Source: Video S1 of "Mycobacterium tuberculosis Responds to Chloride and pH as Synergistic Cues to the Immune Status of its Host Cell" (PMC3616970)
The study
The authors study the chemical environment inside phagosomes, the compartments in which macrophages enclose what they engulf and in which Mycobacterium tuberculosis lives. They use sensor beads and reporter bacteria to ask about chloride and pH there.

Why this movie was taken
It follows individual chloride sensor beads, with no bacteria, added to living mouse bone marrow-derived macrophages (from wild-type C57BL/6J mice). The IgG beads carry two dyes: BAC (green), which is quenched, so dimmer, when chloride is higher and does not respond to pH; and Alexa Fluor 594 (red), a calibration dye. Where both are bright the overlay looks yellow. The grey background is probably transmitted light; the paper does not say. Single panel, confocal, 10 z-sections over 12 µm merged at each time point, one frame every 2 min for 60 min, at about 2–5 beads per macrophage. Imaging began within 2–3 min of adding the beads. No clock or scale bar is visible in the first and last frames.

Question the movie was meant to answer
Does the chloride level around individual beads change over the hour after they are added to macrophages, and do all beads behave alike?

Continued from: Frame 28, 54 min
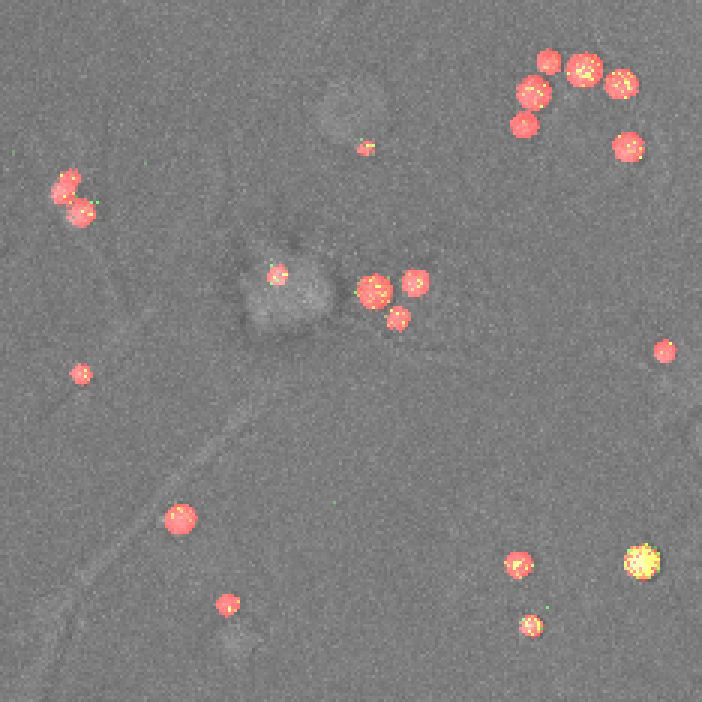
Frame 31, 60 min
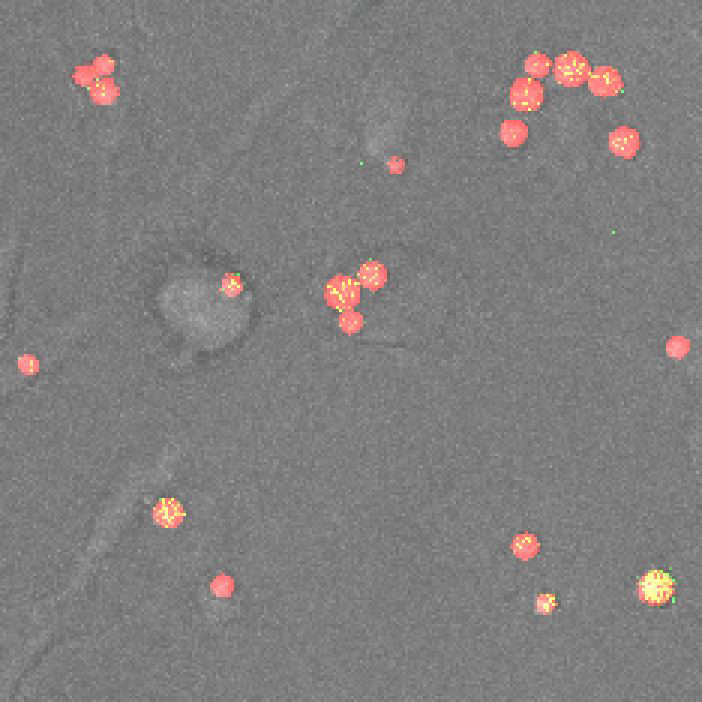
By the end of the hour the macrophages hold most beads in high chloride but never bring them all to one level. The left-hand trio is carried quickly along as a unit and the upper group drifts together, both staying low in BAC, so active transport continues after the chloride rise has largely plateaued. The first rounded cell moves away from the central trio faster than its own bead does. That bead lies within the outline at 56–58 min but near the trailing edge by 60 min, still with some BAC. It could be shifting inside the cell or merely held on its surface.

The lower-left bead, now close beside the long macrophage process, regains BAC only at 60 min, too late to tell chloride loss from fluctuation. The lower-right bead stays bright after an hour of identical imaging, so general bleaching cannot explain the others' dimming. It shifts by most of its own diameter since 54 min after long staying nearly in place, so a cell may be pulling it, bound outside or enclosed, without any chloride rise. A smaller bead near it that came into view late also still carries moderate BAC. The staggered drops elsewhere favour local control, with each compartment probably setting its own timing, although enclosure was never directly shown.

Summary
Macrophages bind IgG-coated beads through Fcγ receptors. In other work they are known to enclose such cargo in phagosomes, which mature by fusing with endosomes and lysosomes while proton pumping and chloride transport change their contents; luminal chloride exceeds 100 mM in lysosomes (PMC7940362). Here most beads carried substantial BAC signal at 0 min, and a few gained more by 4 min. BAC fell relative to Alexa around most of the upper group and its neighbouring pair by 12 min, around the large cluster at 8–20 min, and around the last members of another trio at 22–26 min. Single beads dropped as late as 36–38 min and 44–48 min. About half the beads were strongly quenched by 12 min and over four-fifths by the end. Most quenched beads then stayed quenched while the cells carried them, sometimes quickly, so transport and the chloride rise are separable. A few beads fluctuated; one at the lower right stayed BAC-rich to 60 min, and a smaller late arrival near it kept moderate BAC. The staggered timing probably reflects compartments maturing independently. Sealing, fusion and acidification were not visible here. In the companion movie with pH-sensing pHrodo beads in macrophages, BAC falls within about 10 min while the pHrodo signal begins to rise, and in medium alone pHrodo does not rise, so acidification is likely but its timing on these beads is inferred.

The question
Chloride appears to rise around most beads within the hour, but they do not behave alike. The 0, 12, 26 and 60 min frames show the general BAC loss, while 44 and 60 min show the upper group's last bead changing late. In the companion movie of the same beads in buffer alone, given equal exposures, BAC fades gradually on all beads, by about a third over the hour and never by more than about a quarter to 30% in one step. Several beads in macrophages lose more than two-thirds of their BAC in a single 2 min step, at different times, which fading cannot explain; slow declines are less secure. The answer is clear for direction and variability, but only partial for phagosomal chloride: enclosure was not established and no calibration gives concentrations. The display is an overlay whose scaling is unknown, a few beads were lost from view, and this is one field. Later work also reports chloride rising as macrophage phagosomes mature, citing this study (PMC6375644).

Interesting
1. The lower-right bead never quenches. Beads in buffer alone also look BAC-rich for an hour, so a bead that was never internalised is a simple explanation; a stalled compartment or a faulty sensor is possible too. It moves about a bead's width after 48 min, so a cell may hold it. A bright bead need not mean low chloride: a buffer for similar beads in later, related work contained about 158 mM NaCl (PMC6375644), and if the buffer here was similar, the quenched beads would be in still higher chloride or meet some other quencher. Confidence in persistence is high, in cause low. An outside-only anti-IgG stain and end-point chloride calibration would test this.

2. The upper group's small bead loses BAC early, regains it twice, then drops for good at 44–48 min. Its swings are several times larger than the scatter of beads in buffer, and its touching neighbours do not share them, so they are not simply noise or whole-field focus. Its compartment may lose chloride or exchange contents before maturing; a change in its own depth is not excluded. Confidence is fairly high in the swings and low in their cause. Faster ratio imaging with a membrane marker and a lysosomal fluid tracer could link each change to fusion; chloride-transport inhibitors could test transport.

3. The upper group and the pair, separate at 12 min, draw into an arc by 36 min that is still recognisable at 60 min, though looser. One cell may be gathering phagosomes around its nucleus, as macrophages do persistently with 3 µm particles (PMC5719076), or two cells may have met. Confidence in the cause is low. Membrane and nuclear labels, plus microtubule disruption, would distinguish these.

